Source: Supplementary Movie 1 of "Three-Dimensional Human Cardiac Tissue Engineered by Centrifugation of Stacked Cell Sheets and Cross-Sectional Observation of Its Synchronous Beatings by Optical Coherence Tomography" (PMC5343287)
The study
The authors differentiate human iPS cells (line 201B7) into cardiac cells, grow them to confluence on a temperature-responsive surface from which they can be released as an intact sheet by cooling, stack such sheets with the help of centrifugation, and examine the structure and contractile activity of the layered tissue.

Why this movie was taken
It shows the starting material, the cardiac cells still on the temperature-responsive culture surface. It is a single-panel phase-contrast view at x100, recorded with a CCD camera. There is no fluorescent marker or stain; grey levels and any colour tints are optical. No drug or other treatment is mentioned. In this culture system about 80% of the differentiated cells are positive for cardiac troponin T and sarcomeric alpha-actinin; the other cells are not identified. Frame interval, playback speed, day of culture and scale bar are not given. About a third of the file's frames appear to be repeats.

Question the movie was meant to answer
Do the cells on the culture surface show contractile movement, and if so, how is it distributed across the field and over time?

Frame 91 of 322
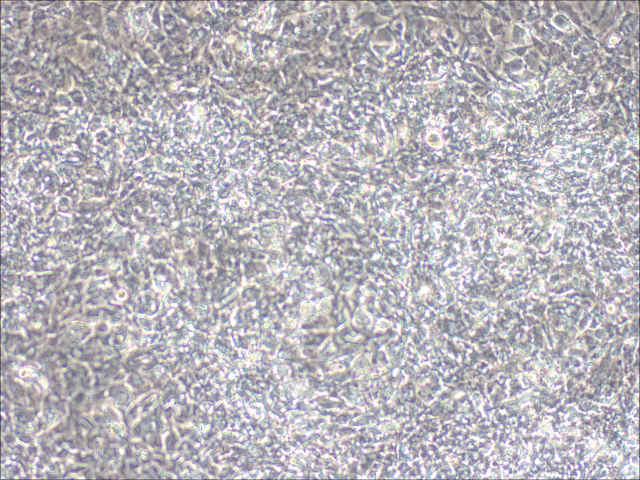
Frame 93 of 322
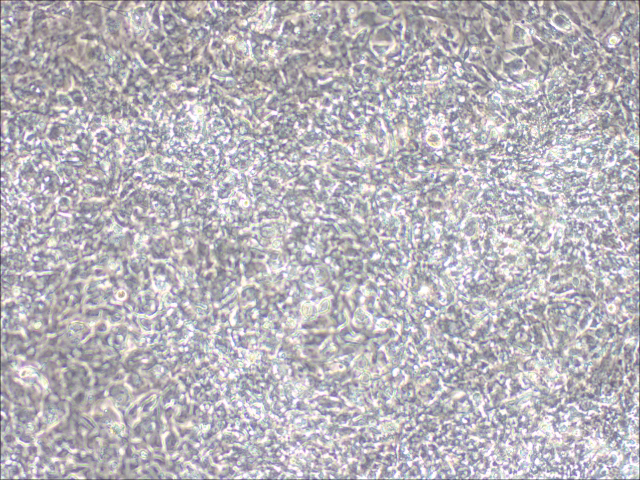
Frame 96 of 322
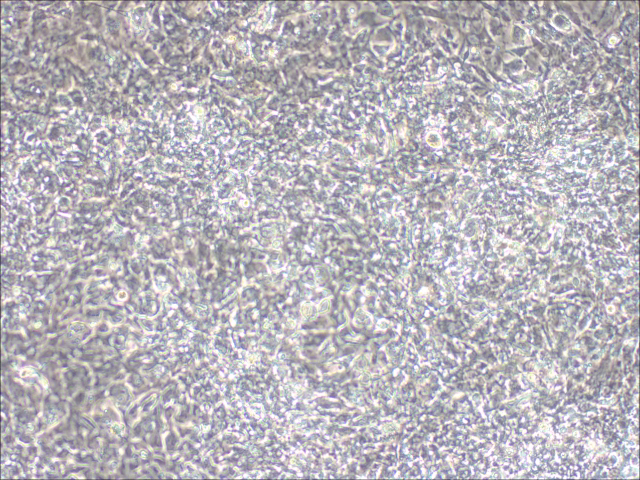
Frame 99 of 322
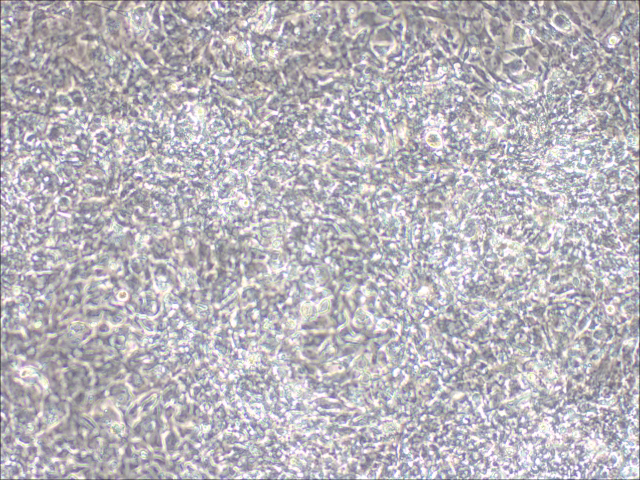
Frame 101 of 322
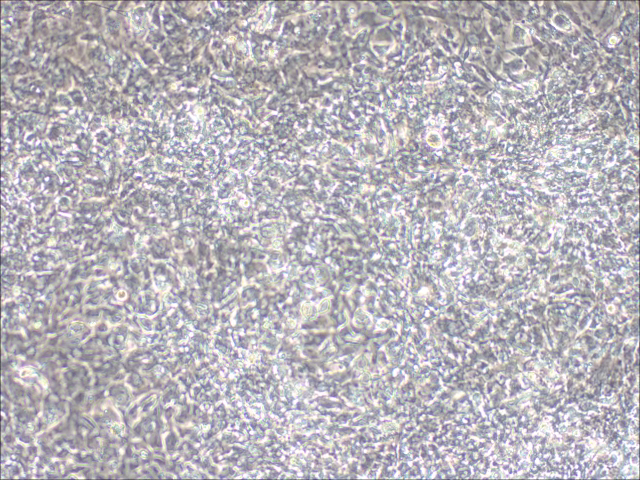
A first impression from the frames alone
One steady rhythm is shared by a mixed, anchored cell layer. Seen: about 24 contractions at a nearly constant interval of roughly 9.8 frames. The kymograph undulations keep their spacing to the end, and distant patches move in opposite directions in the same beat, which excludes stage motion. Established: gap-junction coupling can entrain cardiomyocytes to the fastest pacemaker. Inference: the roughly 20% of cells negative for cardiac markers do not break the field into independently beating patches. The source could be a focal pacemaker or a wave entering from outside the field.

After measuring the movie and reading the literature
One shared heartbeat, with a small skipping spot
All measured parts of the filmed layer of human stem-cell-derived heart cells move at one steady rhythm, as the authors already state, but one small spot at the top edge moves differently on every second beat, and the film cannot show what the non-heart cells do or where the beat starts.

The main finding is real, ordinary and already stated, with one local exception. Tests that would settle mechanism (voltage or calcium imaging, a gap-junction blocker, a cell-type marker) cannot be run on this movie.

Human iPS-derived cardiac cells, still attached to the culture surface, beat at one base rate. In the one field filmed, 300 of 300 patches have a main period within 1% of 9.79 file frames, and 1199 of 1200 finer patches agree. The 23 upward and 24 downward crossings scatter by 0.29-0.30 frame, just what one-frame sampling gives, so finer variability is unknown. Beats were matched in 294 of 300 patches; the other six barely move. About a quarter of patch pairs move oppositely, so stage motion is not the main cause, and the clip is not an obvious loop.

Could passive dragging hide patches with their own rhythm? An artificial rhythm added on top of real beating was missed by a first test but, once shared motion was removed, recovered in 20 of 20 places down to 0.03 pixel. No independent rhythm of that size was found.

The same test exposed an exception. A small spot at the top edge carries motion at twice the beat period: 3 of 1200 fine patches, none at six control frequencies. Leaving out each beat in turn, its odd or even identity was predicted in 23 of 23 beats, against 0 or 1 of 23 in four control areas. The spot was chosen after seeing the data, touches the frame edge, moves by under a tenth of a pixel and does not exceed the largest shuffled value. Local alternans or a 2:1 response is the likeliest cause, but contraction there is inferred.

Coupling through gap junctions fits the common rate and the authors' earlier work but is not tested here. Nothing marks the roughly 20% non-cardiac cells, so their role cannot be judged. Timing offsets are repeatable but sub-frame, with only a marginal lower-right-first trend, so the source is unknown. If playback is real time near 30 frames/s, the rate is about 3.1 Hz, within reach of circulating waves; the legend does not say.

The paper writes that the cells 'beat spontaneously and synchronously' in this movie; none of its five figures shows it. Nearest other work records synchronous sheet motion with propagating excitation (PMC7511828) and drug-induced alternans in 201B7 sheets (PMC11666346). What remains new is one unreplicated spot.

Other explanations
1. Passive dragging spreads the rhythm to inactive areas: surely contributes (one mode 88.5%; shortening and stretching regions). As the only reason the whole field shares the rate: about 10%. An independent rhythm on top of dragging would have been detected to 0.03 px.
2. Stage, focus or exposure oscillation: about 2%; contradicted by opposing directions and by alternation in one spot only.
3. Looped clip: about 2%.
4. Source of rhythm: ordinary pacemaker/outside wave about 65%, fast circulating wave about 30%. Movie 3's cycle of 28.8 frames against 1 s per sequence in Figure 4 puts that file near 30 frames/s; if Movie 1 is alike and real time (its legend alone does not say so) the rate is about 3.1 Hz. Circulating waves in iPS tissue run 220 +/- 74 bpm (PMC10850789) or 2.5-2.8 Hz (PMC5715012). Against: playback unknown; no rotation seen.
5. For the alternating spot: local alternans or 2:1 response in a few cells (about 60%); a floating or out-of-focus object, or passive buckling that alternates (about 25%); frame-sampling or compression artefact at the edge (about 15%; against it, 23 of 23 beats with the border rows removed and no such pattern in four control areas).

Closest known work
PMC5343287 (source, opened): same movie and same synchrony statement; no numbers, no exception.
PMC7511828 (opened at passages): nearest for shared motion; motion vectors and field potential in iPS cardiomyocyte sheets, one propagating excitation giving synchronous movement. Here: no electrical recording.
PMC5715012 (opened at passages): synchronised one-way propagation in sheets with about half non-myocytes, and 2.5-2.8 Hz re-entry after drug; covers the mixed-cell idea.
PMC11666346 (opened at passages): nearest for the exception; same 201B7 line, cardiac cell sheets, alternating strong and weak contractions after isoproterenol, also in spontaneous beating. Differs: drug-induced and measured as sheet force or well fluorescence; here no drug is mentioned and one spot only.
PMC10850789 (opened at passages): fast circulating waves in iPS monolayers.
PMC5668641 (opened at passages): rat sheet beat transmission by OCT. PMC4632504 (opened at passages): fibroblast fraction lowers beat rate.
Left as new: only a single small spot of apparent alternate-beat motion in an otherwise regular sheet; local block and alternans are themselves known phenomena (PMC4935945 title and abstract only).

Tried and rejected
Dropping repeated frames: interval SD worsened to 0.67-0.85 and explained variance fell to about 0.83, so file time is the better clock. Pooled test for alternating beats was negative (f0/2 power 0.00026 of f0); it missed the local spot, so my earlier statement of no every-other-beat component was too wide. Harmonic residual test gave false 13.9-frame peaks scaling with patch motion, a frame-timing artefact, and missed superimposed rhythms; replaced by shared-time-course removal. Slow (30-40 frame) residuals in some top-edge and right-side patches, up to 0.075 px at 16-px scale, were not pursued. Propagation direction: marginal only. No blended frames. Kymograph streak: no clear object seen. Raw crops of the spot over six frames show no difference by eye. Literature searches for a local alternans case in iPS monolayers gave no closer hit.

